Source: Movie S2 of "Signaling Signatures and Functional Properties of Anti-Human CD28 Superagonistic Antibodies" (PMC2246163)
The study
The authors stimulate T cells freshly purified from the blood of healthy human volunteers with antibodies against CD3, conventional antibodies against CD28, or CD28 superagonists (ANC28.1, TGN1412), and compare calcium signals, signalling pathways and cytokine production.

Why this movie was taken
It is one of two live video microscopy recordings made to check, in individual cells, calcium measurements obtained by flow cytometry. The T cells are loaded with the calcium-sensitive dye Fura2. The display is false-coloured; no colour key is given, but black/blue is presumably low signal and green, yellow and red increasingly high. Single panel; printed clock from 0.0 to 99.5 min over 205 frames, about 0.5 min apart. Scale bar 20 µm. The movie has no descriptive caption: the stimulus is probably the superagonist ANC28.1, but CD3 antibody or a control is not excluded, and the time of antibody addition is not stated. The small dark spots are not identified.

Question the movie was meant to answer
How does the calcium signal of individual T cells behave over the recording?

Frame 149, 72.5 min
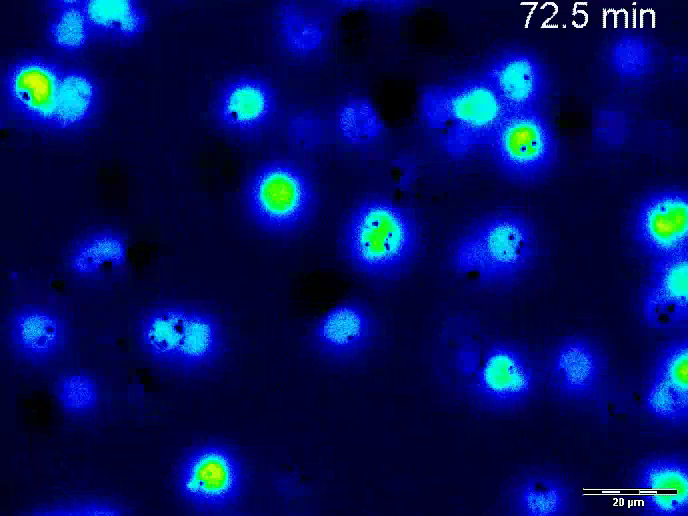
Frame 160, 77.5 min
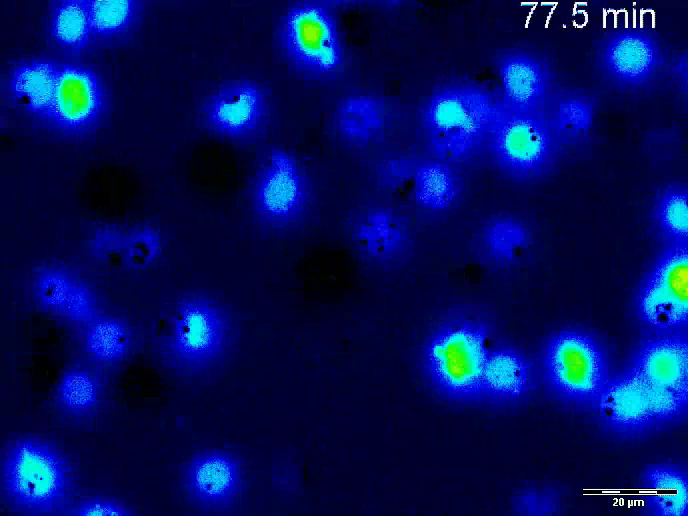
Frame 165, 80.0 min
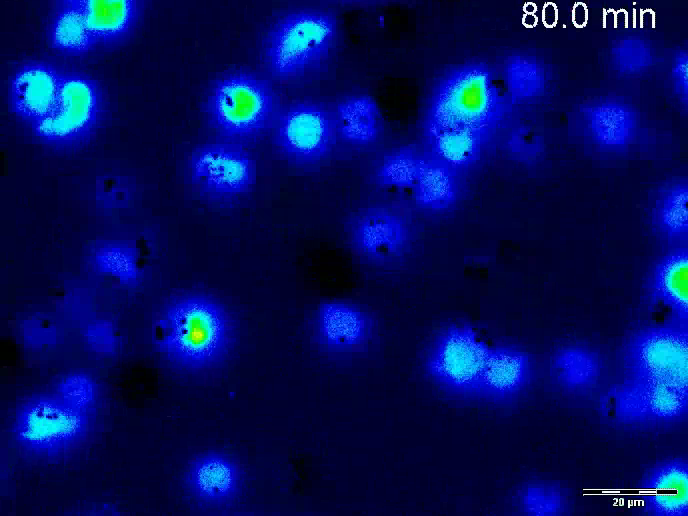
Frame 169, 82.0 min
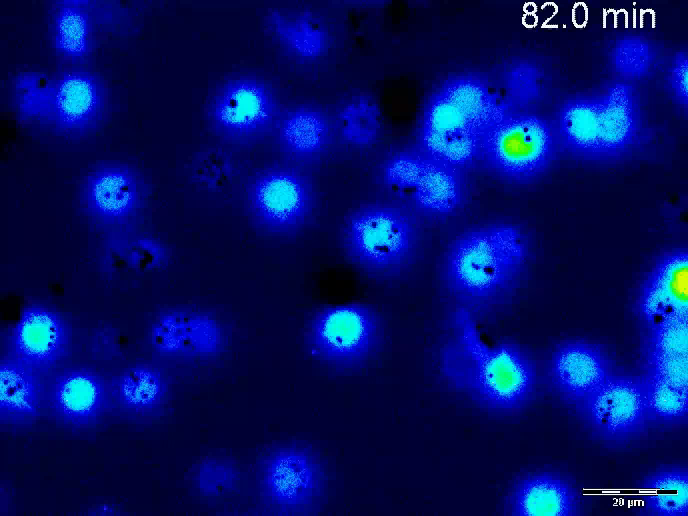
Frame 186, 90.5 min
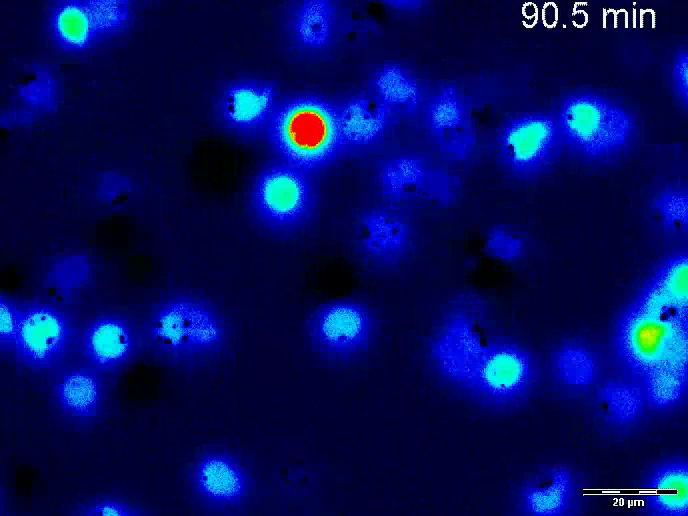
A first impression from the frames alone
A spotted cell apparently crawls through a nearly sessile population while its calcium stays moderately raised. Seen: an irregular, spotted, moderately raised cell sits at the bottom edge at 76.5 min, higher at 77.5, higher again and stretched at 79.5 and 80.0, and a similar cell lies at the left edge at 82.0. Measured roughly on the contact sheets against the scale bar, the steps are about 9-10 µm per 2 min, or 4-5 µm/min. Landmark cells (speckled cell, lone cell below centre, lower-edge cell) stay in place for the whole recording. Established: a few µm/min is plausible for T cell crawling. Inference: at least one cell stays motile late, without a full-scale transient in the sampled frames. This would fit the idea that strong or sustained calcium, rather than moderate elevation, stops crawling. The notes do not describe it, and identity between sampled frames is assumed.

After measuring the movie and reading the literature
One crawling cell keeps moving through calcium spikes
In a dish of mostly stationary human blood T cells, one cell was followed as it crept in from the edge at about 5 micrometres per minute, without a visible stop when its calcium colour briefly jumped nearly to the top of the scale.

What could not be tested comes first. The movie has no T cell marker, no transmitted light, no stated stimulus and no unstimulated control, so who the moving cell is, and what its stimulus did, stay open. Everything below rests on one cell.

The movie shows human T cells loaded with Fura2, most of them settled. The first reader saw an irregular spotted cell at five sampled times and inferred one crawling cell with moderate calcium.

The crawling is real. Every frame from 157 to 169 shows one changing outline moving from the bottom edge to the left edge, 21.4 µm net in 4.5 min, while neighbours stay put. All nine sites tested on its path are plain background in 30 frames before and after, so fixed cells are not lighting in turn. An unbiased tracker ranked it first of 155 track fragments. Thirty other bright tracks show no common shift at that time, and the cell turns by up to 130 degrees between steps. Passive drift is therefore unlikely but not excluded: several dark discs at the left edge also travel upward at other times.

The calcium half is wrong. The contact sheets skipped two peaks: green-yellow at 77.0 min, and 4.89 on a 0-5 colour scale at 81.0 min. The cell takes a short step into the second peak (1.7 µm) and its longest step out of it (5.2 µm), so a slowing shorter than about 30 s could be hidden. Nine steps give no usable correlation.

Some measurements lean the other way. Across 103 tracks, signal and step are weakly negatively related (median rho -0.11), and long-moving tracks are mostly dark discs: 10 of 64 moved over 8 µm. One resident cell switches between dark and bright, so some discs are low-signal cells; others may be unloaded or different cells. These results are compatible with calcium slowing crawling, but centroid noise and unequal detection prevent a conclusion.

Movie S1 has one comparable traveller of uncertain identity, 81 µm net in 10 min.

The paper does not show or describe this cell, and says superagonists induced no migration, data not shown. The nearest known result already reports brief calcium peaks unrelated to velocity in migrating human T cells, with slowing during sustained elevation (PMC5747518). This is one more example of the first pattern.

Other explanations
1. Fixed cells lighting in turn: rejected, 9 of 9 path sites otherwise empty; about 2%.
2. Passive drift of a loose cell: about 15%. For: long-moving dark discs at the left edge also go upward (frames 139-150, 177-185, 178-190, 186-196), and debris specks jitter nearby. Against: stretching outline, turns up to 130 degrees, no common shift of 30 other bright tracks, the neighbouring resident dark cell at (143,383) moved 0.7 µm, and the one other dark disc moving then (top of field) went 7.6 µm left.
3. Contaminating non-T cell, such as a monocyte: about 15%, overlapping with the main explanation. Cells were enriched by non-T depletion; no marker in the movie.
4. 'Strong or sustained calcium stops crawling, moderate does not': this cell does not support it, since it continued after 1 near-full-scale brief peak. Sustained elevation is untested. Against my reading: within-track correlation of signal and step is weakly negative in 103 tracks (median rho -0.11, p 3e-9), the direction this rival predicts, and long-moving tracks are mostly dark, low-signal discs. The correlation is small, binned median steps are flat (0.54-0.59 µm), and dim cells have noisier centroids (inference), so it does not decide.

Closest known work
Nearest: PMC5747518 (opened), human T cells with a ratiometric calcium reporter. Same: 'brief peaks unrelated to changes in cell velocity'. Differs: sustained elevations there reduced velocity (5.9 against 10.0 µm/min); activated cells on ICAM-1 in microchannels, no superagonist. What is left as new: only one further example, in freshly purified cells under an unstated stimulus.
PMC8098977 (opened): opinion article citing rodent work in which superagonistic CD28 antibody arrests T cells. The passages read contain no calcium imaging of crawling cells.
PMC3509022 (opened): CD28 blockade raised human effector T cell mobility and lowered calcium peaks with antigen-presenting cells; opposite manipulation.
PMC5747524 (not opened, abstract only): calcium reporter mouse for tracking T cells.
PMC2246163 (source, opened): no migration induced by superagonists, data not shown.

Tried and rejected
Sequential lighting (rejected). Field drift or common flow at the time (not found). Duplicate frames: only 2 and 202 near-repeat, outside the window. Pooled speed against signal: weak negative, not decisive. Population median step falls from about 0.64 to 0.45 µm per frame, but noise and shape change contribute, so slowing is not claimed. Other large bright tracks viewed look like swaps. Dark-disc tracks were re-linked with the bright-track gate, which cut those over 15 µm from 5 to 3; detection differs between dark and bright, so mover fractions were not compared statistically.

